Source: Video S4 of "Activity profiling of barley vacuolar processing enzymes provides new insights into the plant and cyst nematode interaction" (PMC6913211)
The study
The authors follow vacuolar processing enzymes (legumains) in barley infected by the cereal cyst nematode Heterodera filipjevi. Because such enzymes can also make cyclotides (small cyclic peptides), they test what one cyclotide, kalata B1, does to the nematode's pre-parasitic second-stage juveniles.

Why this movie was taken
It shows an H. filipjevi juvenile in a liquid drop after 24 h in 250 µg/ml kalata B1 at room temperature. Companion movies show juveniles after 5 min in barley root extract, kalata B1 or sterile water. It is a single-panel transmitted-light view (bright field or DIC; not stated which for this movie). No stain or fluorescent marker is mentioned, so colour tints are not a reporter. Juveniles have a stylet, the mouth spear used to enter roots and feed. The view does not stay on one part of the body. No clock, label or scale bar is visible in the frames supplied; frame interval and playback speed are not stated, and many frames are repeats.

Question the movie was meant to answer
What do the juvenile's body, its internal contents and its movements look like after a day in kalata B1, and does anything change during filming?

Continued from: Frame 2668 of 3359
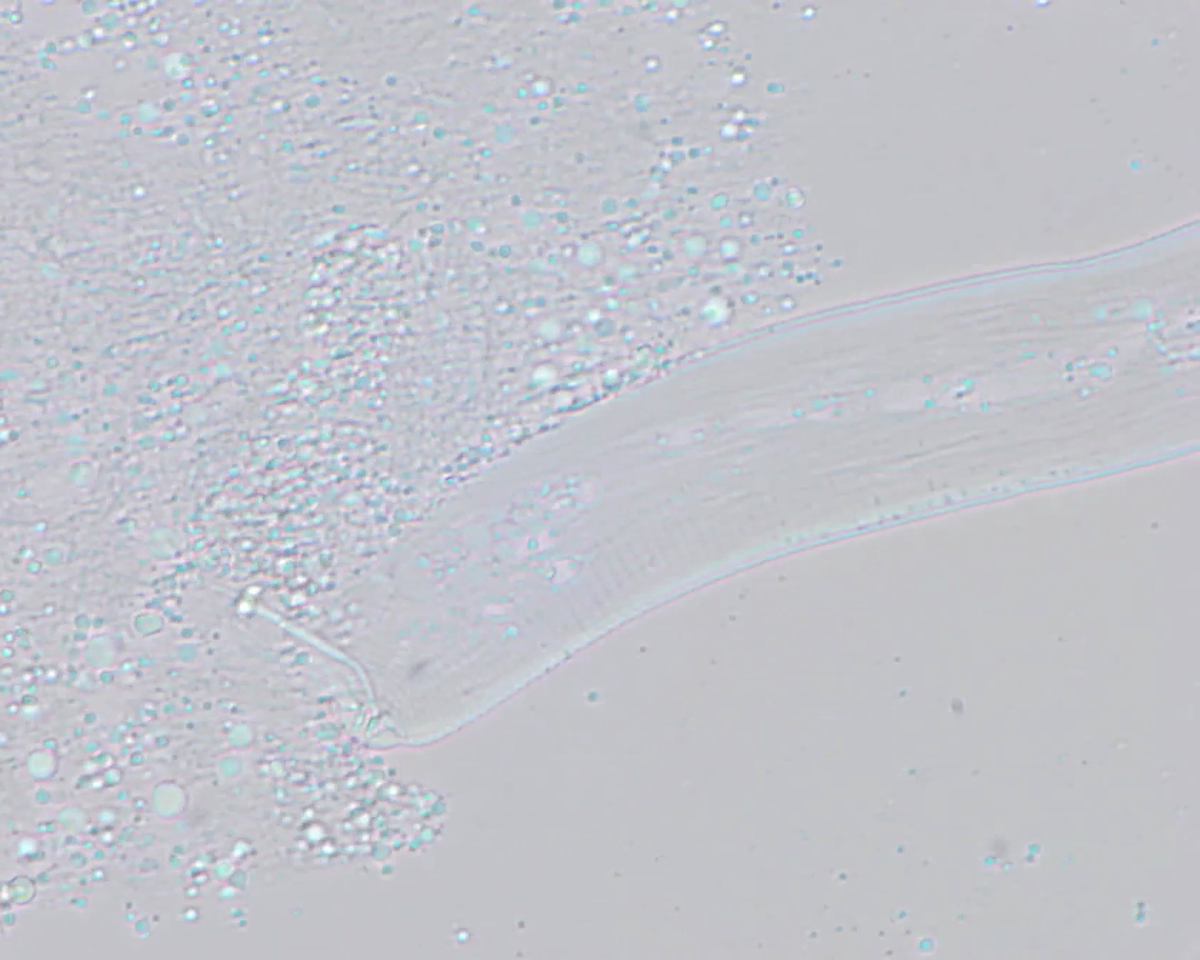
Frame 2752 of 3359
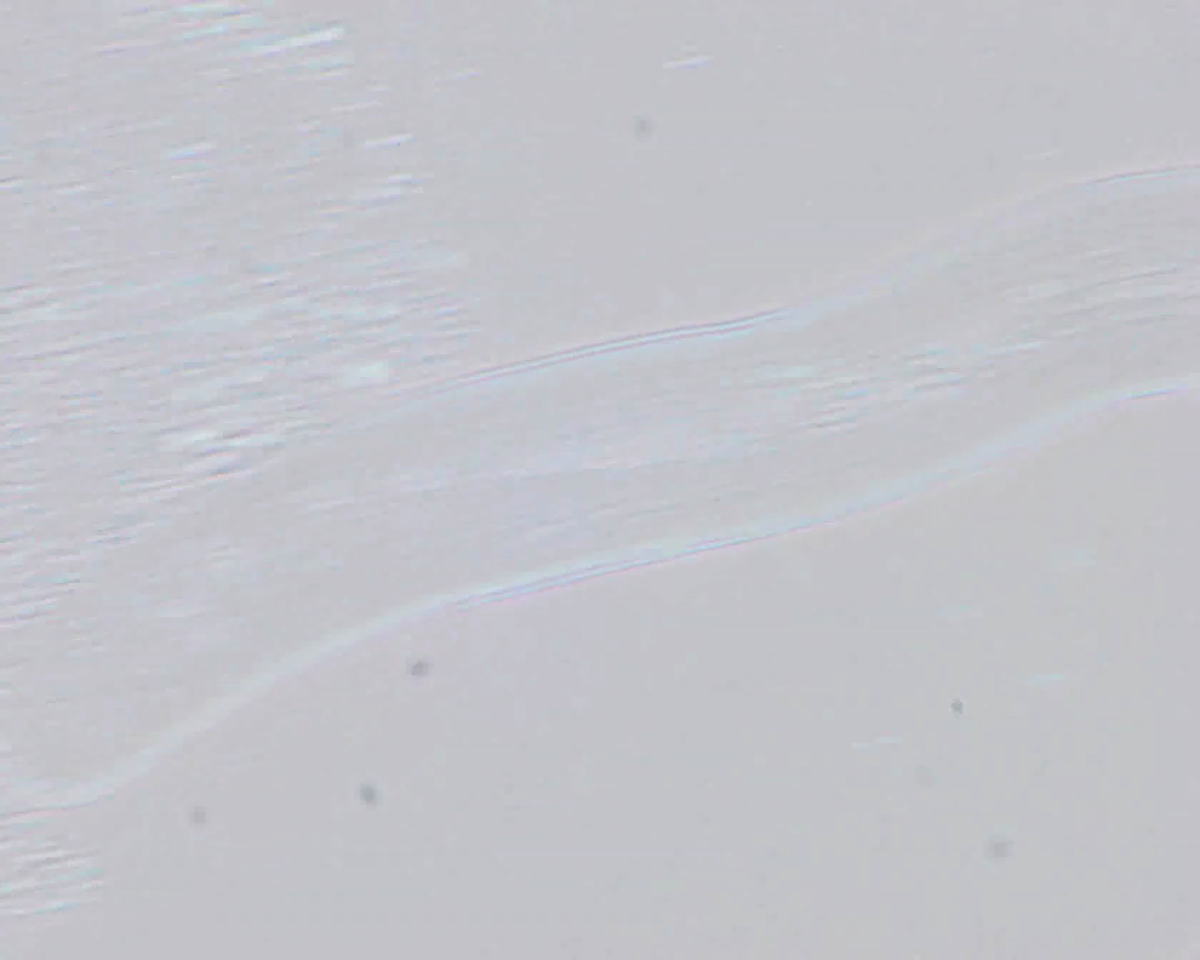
The carcass has now come to a near standstill: the pressure or wall recoil that drove its contents out is balanced, spent or blocked. Carcass and cloud first finish travelling together with the stage and come to rest. From then until the last moments, pale compartments behind the breach, the sparse thread and the dense rear droplets barely move relative to the wall. Those rear droplets, probably a surviving stretch of lipid-rich intestine, begin abruptly where the thread ends, yet do not advance. This supports poor connection to the breach, although earlier lulls ended in pulses.

Outside, droplets keep their sizes and spacing, without obvious merging. A few oval bodies at the cloud's edge stay oval in still liquid, so they are probably membrane-bound remnants or touching droplets rather than single free oil drops. Cuticular rings and striations sharpen and fade with focus, so the wall is not visibly changing.

At the end, carcass and cloud streak together past fixed optical dust, so this is another stage movement, not renewed emptying. More trunk appears with a continuous outline, but its contents are too blurred to judge.

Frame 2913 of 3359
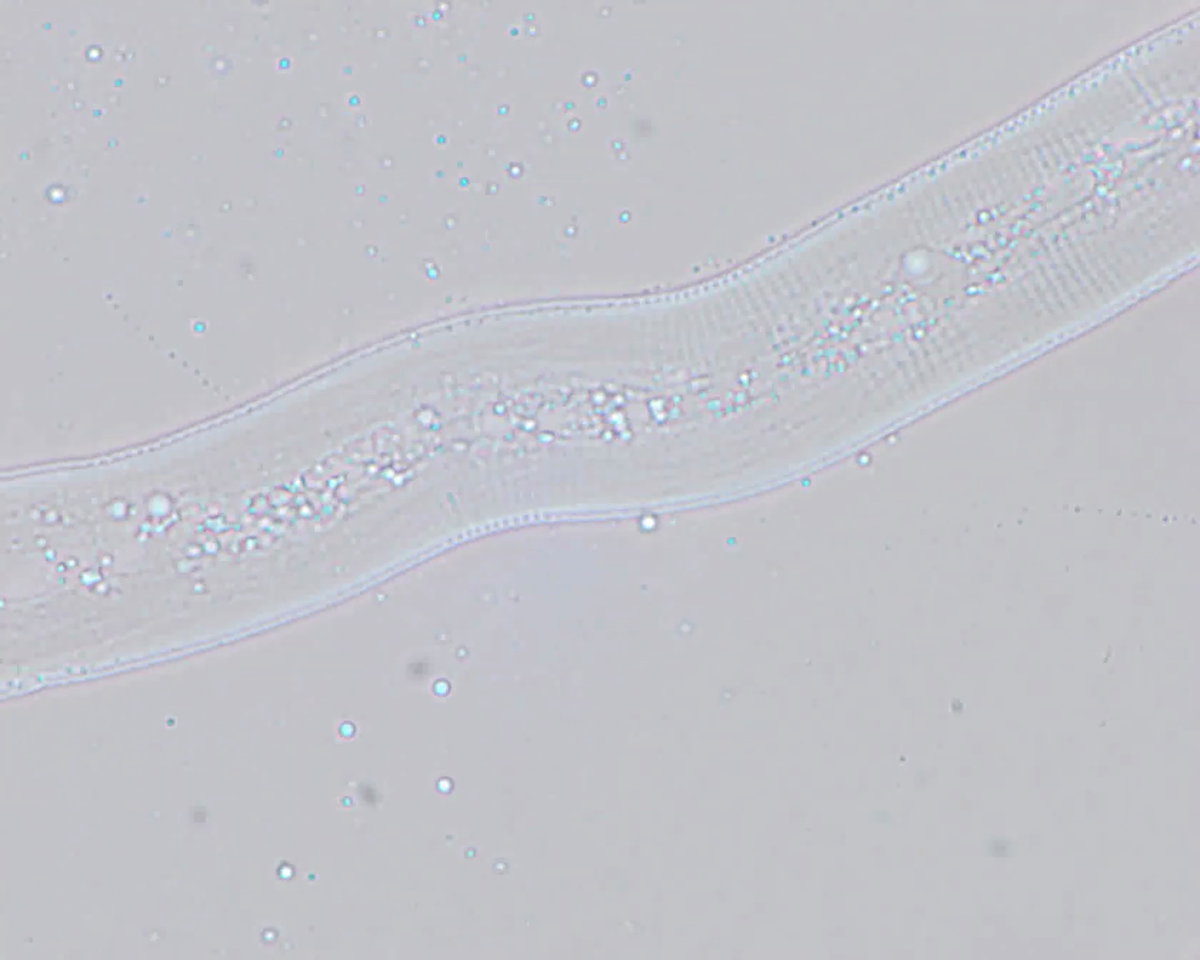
The carcass has stopped emptying within the resolution of this interval, although a long column of its insides remains. As stage movements bring the mid-body into view, the dense rear droplets prove to be the front of a column running through it, probably remnants of lipid-rich intestine. The column fills only about a third of the body width and has loose stretches, so this tissue may have lost volume, but its original state was never seen.

A large pale droplet inside keeps the same distance from one clinging to the outer wall, so the contents are not creeping forward. Pressure is therefore probably spent, or the column is held by surviving tissue or a blockage. Expelled droplets also keep their arrangement.

The gentle body bends do not change, as expected without muscle activity. Regular cuticle annules and unbroken margins show no second breach here. This fits a local failure at the head rather than visible general cuticle breakdown; subtler weakening by kalata B1 remains possible.

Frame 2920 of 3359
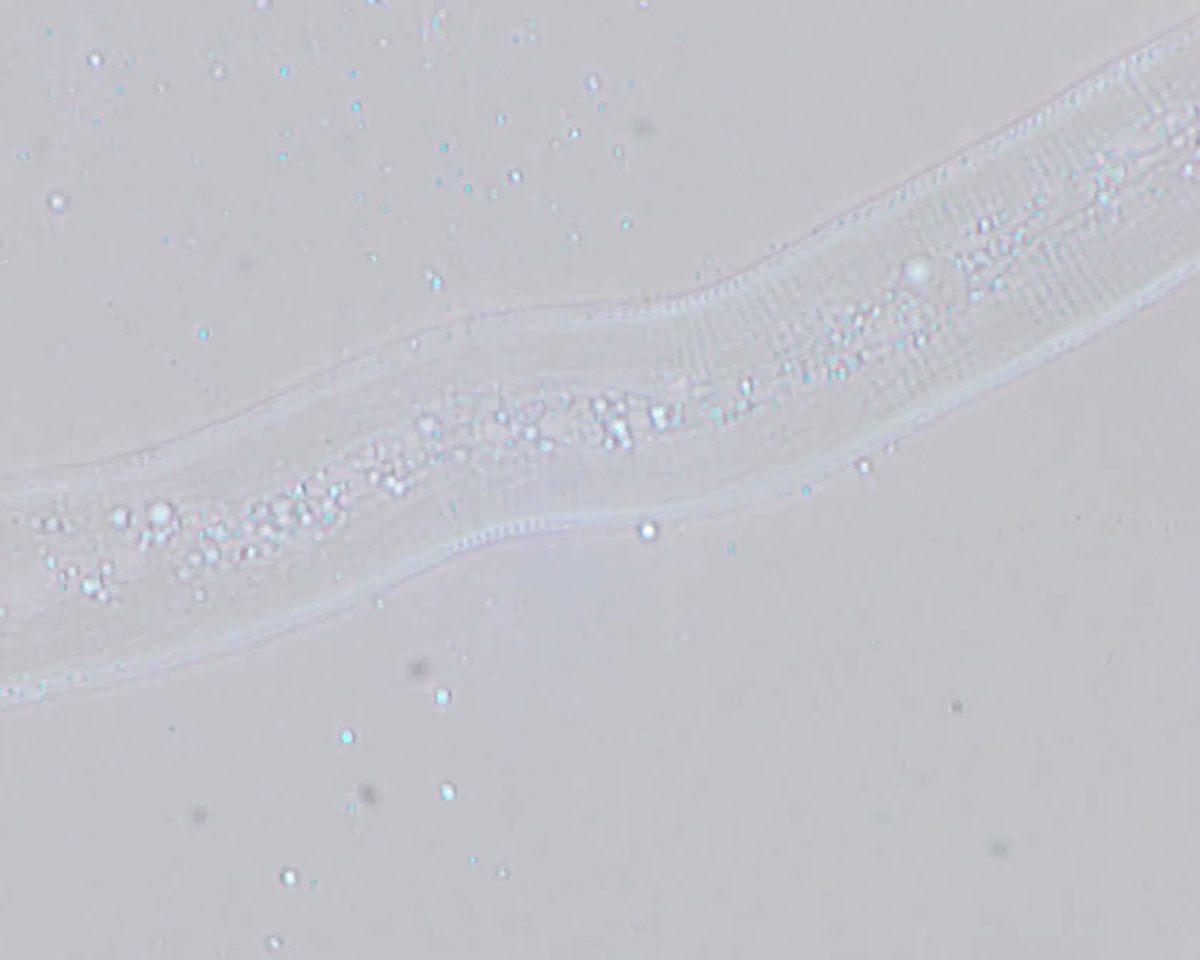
The carcass shows no resolvable biological change: its remaining column of intestinal remnants neither advances nor thins. Body wall, internal droplets and free droplets in the surrounding liquid all shift together by a small amount while optical dust stays put, so this is a slight stage or drop movement rather than renewed outflow or a muscle twitch. The body keeps the same gentle bends.

The wall margins look fainter because the focus has changed, which is not loss of cuticle; the regular annules are still visible.

A clear rounded area lies beside the large pale droplet, with small refractile droplets skirting its edge. It was already faintly outlined, so it has not newly formed. It is probably a vacuole-like remnant or a fluid gap in the column, though a surviving mid-body structure such as the genital primordium cannot be excluded. Its stable outline suggests that little is flowing here, and it says nothing new about kalata B1's role.

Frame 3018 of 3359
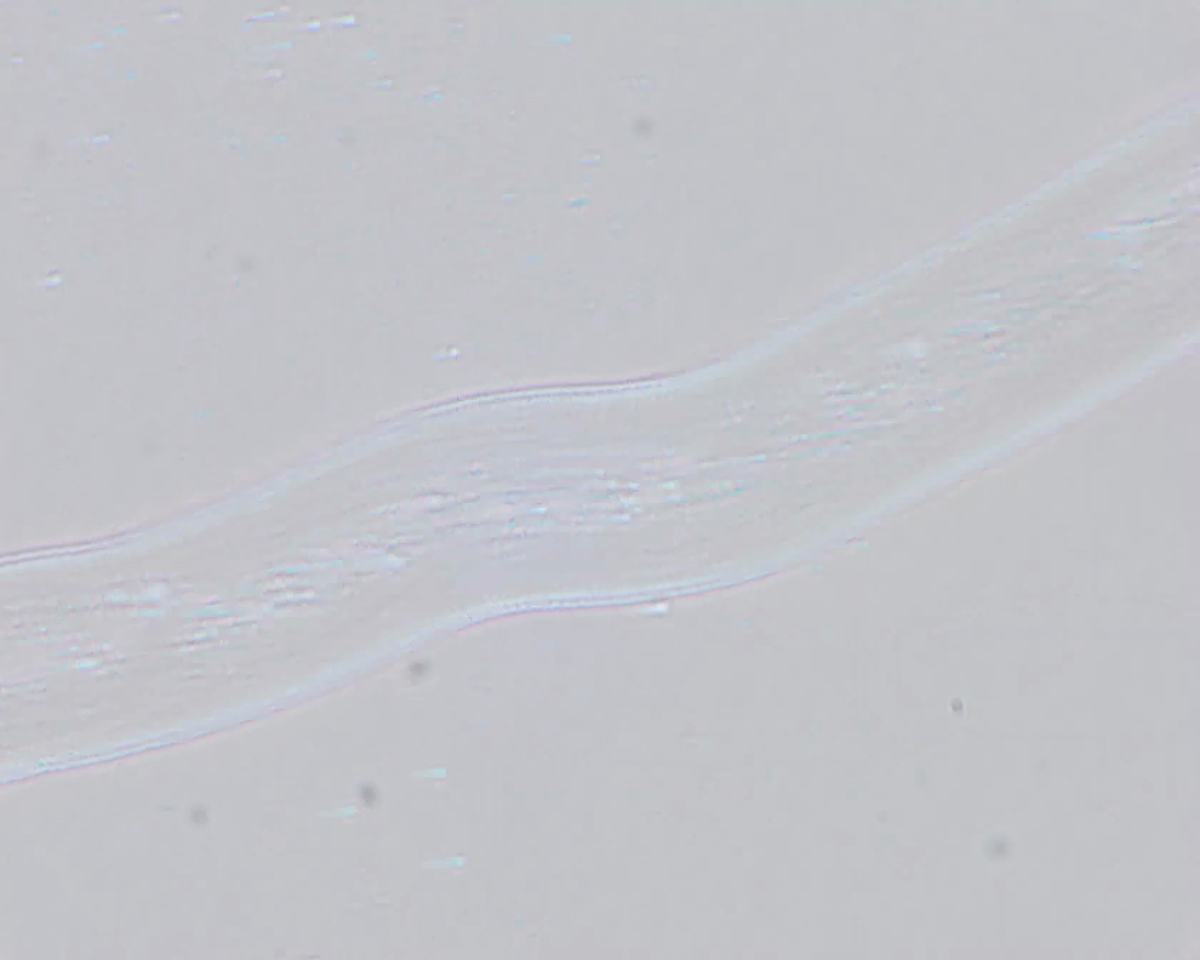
The carcass holds its remaining contents without any resolvable flow, so the pressure that emptied the front is not moving this mid-body tissue. After an early shift that carries body and free droplets together past fixed optical dust, the column stays still for most of the interval. Its large pale droplet and the small refractile ones keep their spacing to each other and to droplets clinging outside the wall.

Sharper focus shows the small droplets partly arranged in two rows toward the rear. They may lie in surviving intestinal cells on either side of a collapsed lumen, which would help explain why they do not drift as free oil would. The clear area beside the pale droplet becomes less distinct as focus changes, so its loss cannot be inferred.

Regular annules continue along both margins, and the bends do not change, so there is no sign of a second breach or muscle activity. The final streaking affects wall, column and outside droplets alike: another stage movement, with nothing new about kalata B1.

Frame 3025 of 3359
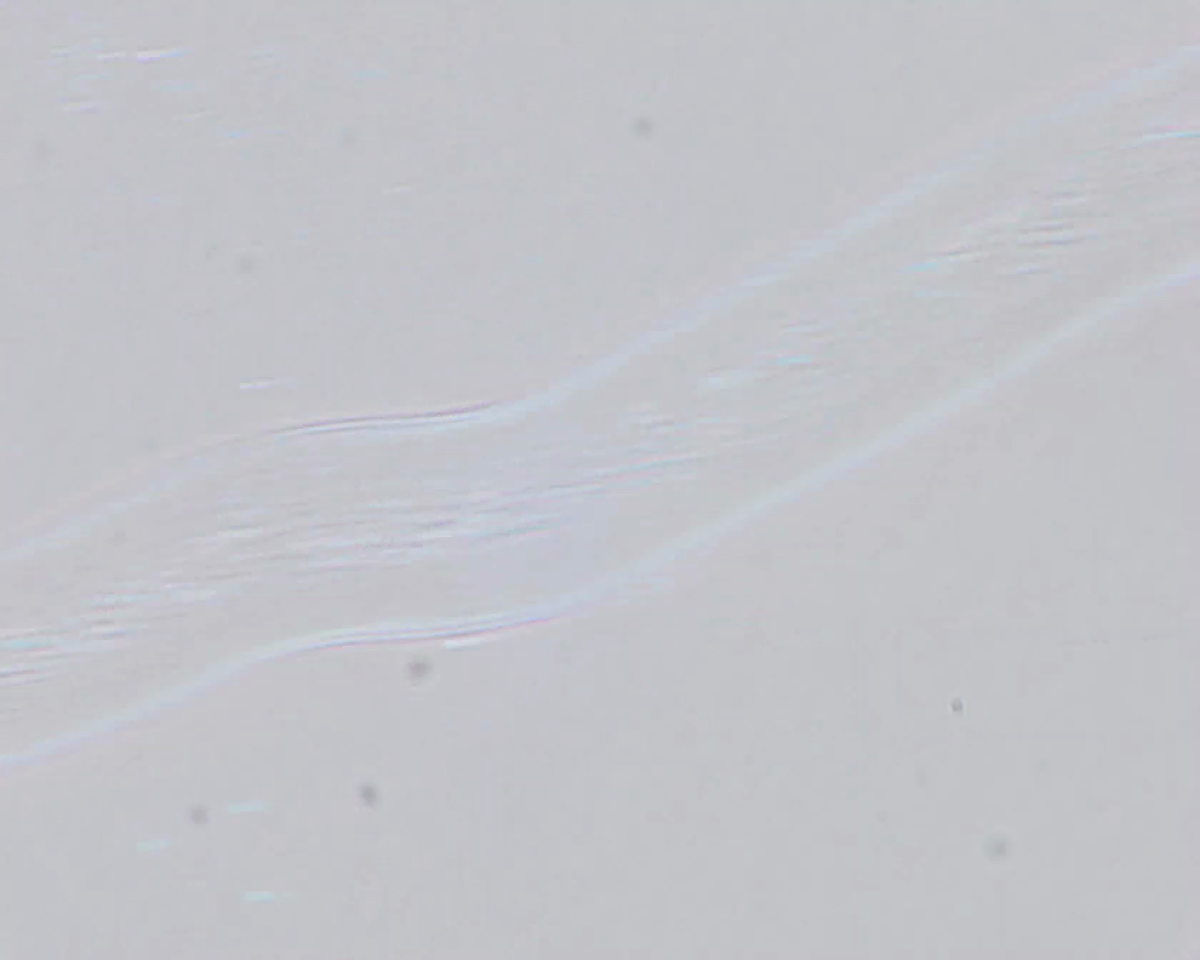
The carcass shows no resolvable biological change: its remaining intestinal column is carried along with the body wall, not pushed through it. The large pale droplet keeps the same spacing from the droplet clinging outside the cuticle, while both move by nearly a body width. Free droplets in the surrounding liquid shift by about the same amount, and optical dust stays put. This is the stage movement that began at the end of the last interval, so the streaks inside the trunk are motion blur rather than renewed flow toward the breach.

The gentle bends travel with the body without changing shape, as expected of a carcass with no muscle activity. A little more trunk, probably farther back, comes into view with both margins continuous and some refractile droplets inside, so part of the contents seems to persist there. Blur hides the annules and the two rows of droplets, so the state of the intestinal cells cannot be judged, and nothing new bears on kalata B1.

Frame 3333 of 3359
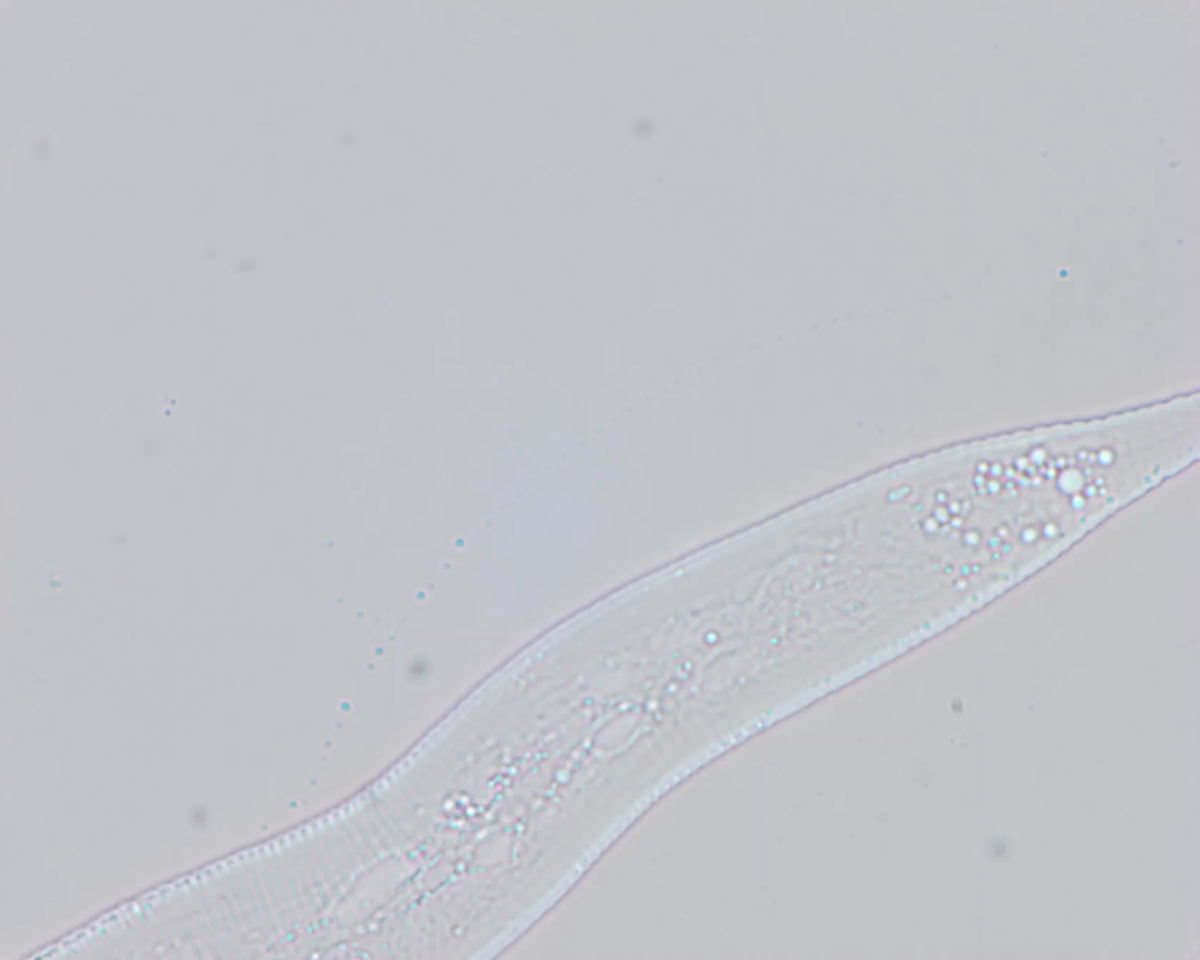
The carcass keeps its hind contents in place, so the pressure released at the head is no longer draining the rear. The large pale droplet holds its spacing from droplets outside the wall, and a cluster beside oval clear compartments near the bend keeps its arrangement as stage movements bring the rear body into view.

The remaining tissue varies along the body. Behind the mid-body, the droplet column gives way to sparse, finely textured material, and then large smooth refractile droplets surround a clear space just before the taper, probably toward the tail. These are probably lipid stores in the posterior intestine, spared or trapped far from the breach, though displaced lipid is possible. Several similar clear compartments make a genital primordium less likely for the one noted earlier; they fit vacuoles or fluid gaps better.

The annulated wall is continuous with unchanged bends, so no second breach or muscle activity appears. The tail tip is out of view, and a role for kalata B1 in the rupture remains unproven.

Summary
A nematode juvenile is a pressurised tube: annulated cuticle and lengthwise muscle enclose the pharynx, glands and lipid-rich intestine, and the head framework holds the stylet. At frame 1 the front end is structurally intact. By frame 519 the animal has crept slightly forward and nearly stopped, without stylet thrusts or a bending wave. By frame 687 the front has swelled by about 4–5%, the pharynx has slid forward, the food canal has buckled and granules have crowded behind the stylet knobs.

By frame 694 the body wall has burst just behind the lips. The stylet swings out through the breach, its tip still held, as lipid droplets and probable gland and intestinal contents pour into the drop. The stretched wall springs back: annules near the head end up about a third closer together, most of the change coming at the burst and the rest by about frame 1170. Emptying continues in pulses (frames 736–2360), probably driven by wall recoil at first and by residual pressure from farther back later, and interrupted by plugs of soft tissue, then nearly stops by frame 2640. The later shifts of the whole carcass are stage movements. Frames 2752–3333 show motionless remnants in the mid-body and large droplets retained near the tail taper. Real durations are unknown.

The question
The movie answers what the juvenile looks like, but only partly what kalata B1 does. After a day in the cyclotide, the cuticle, stylet, food canal and gland granules are still recognisable (frame 1), and no stylet thrusting, pumping or crawling appears. Companion juveniles filmed after 5 min in water or kalata B1 do bend and move their heads. This animal is about a quarter wider than the one in water at nearly equal stylet length, so it may be swollen or flattened. The creep and pharyngeal slide (frames 519, 687) do not prove that it is alive. A drastic change does occur during filming: swelling, then rupture between frames 687 and 694, then loss of much of the contents (frames 834, 2360), while the wall elsewhere in view stays continuous (frame 3333). Kalata B1 may have weakened the animal, but osmotic swelling or coverslip compression could also explain the burst. One juvenile without a 24 h water control cannot separate these.

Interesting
1. The front widens, first around and behind the metacorpus and then at the head, as the pharynx slides forward shortly before the burst (frame 687). This could be rising internal pressure or a last muscle contraction. I am confident of the movement and widening, not their cause. Test: high-speed filming of treated, water-kept, muscle-paralysed and heat-killed juveniles, with and without controlled compression.

2. The wall fails just behind the lips while annules elsewhere stay regular (frames 694, 2913). The head junction may be a mechanical weak point, or cyclotide may act there first. The local failure is clear; selective action is speculative. Test: map rupture sites under measured pressure across doses, use an inactive kalata B1 variant, and examine the cuticle and underlying membranes by electron microscopy.

3. Droplets near the tail taper stay in place while the front empties, and most expelled droplets remain separate (frames 2360, 3333). Tissue plugs or attached intestinal cells may isolate the rear, and coats may stabilise the lipid. Both are moderately likely. Test: stain neutral lipid and membranes, then track both through deliberate rupture.

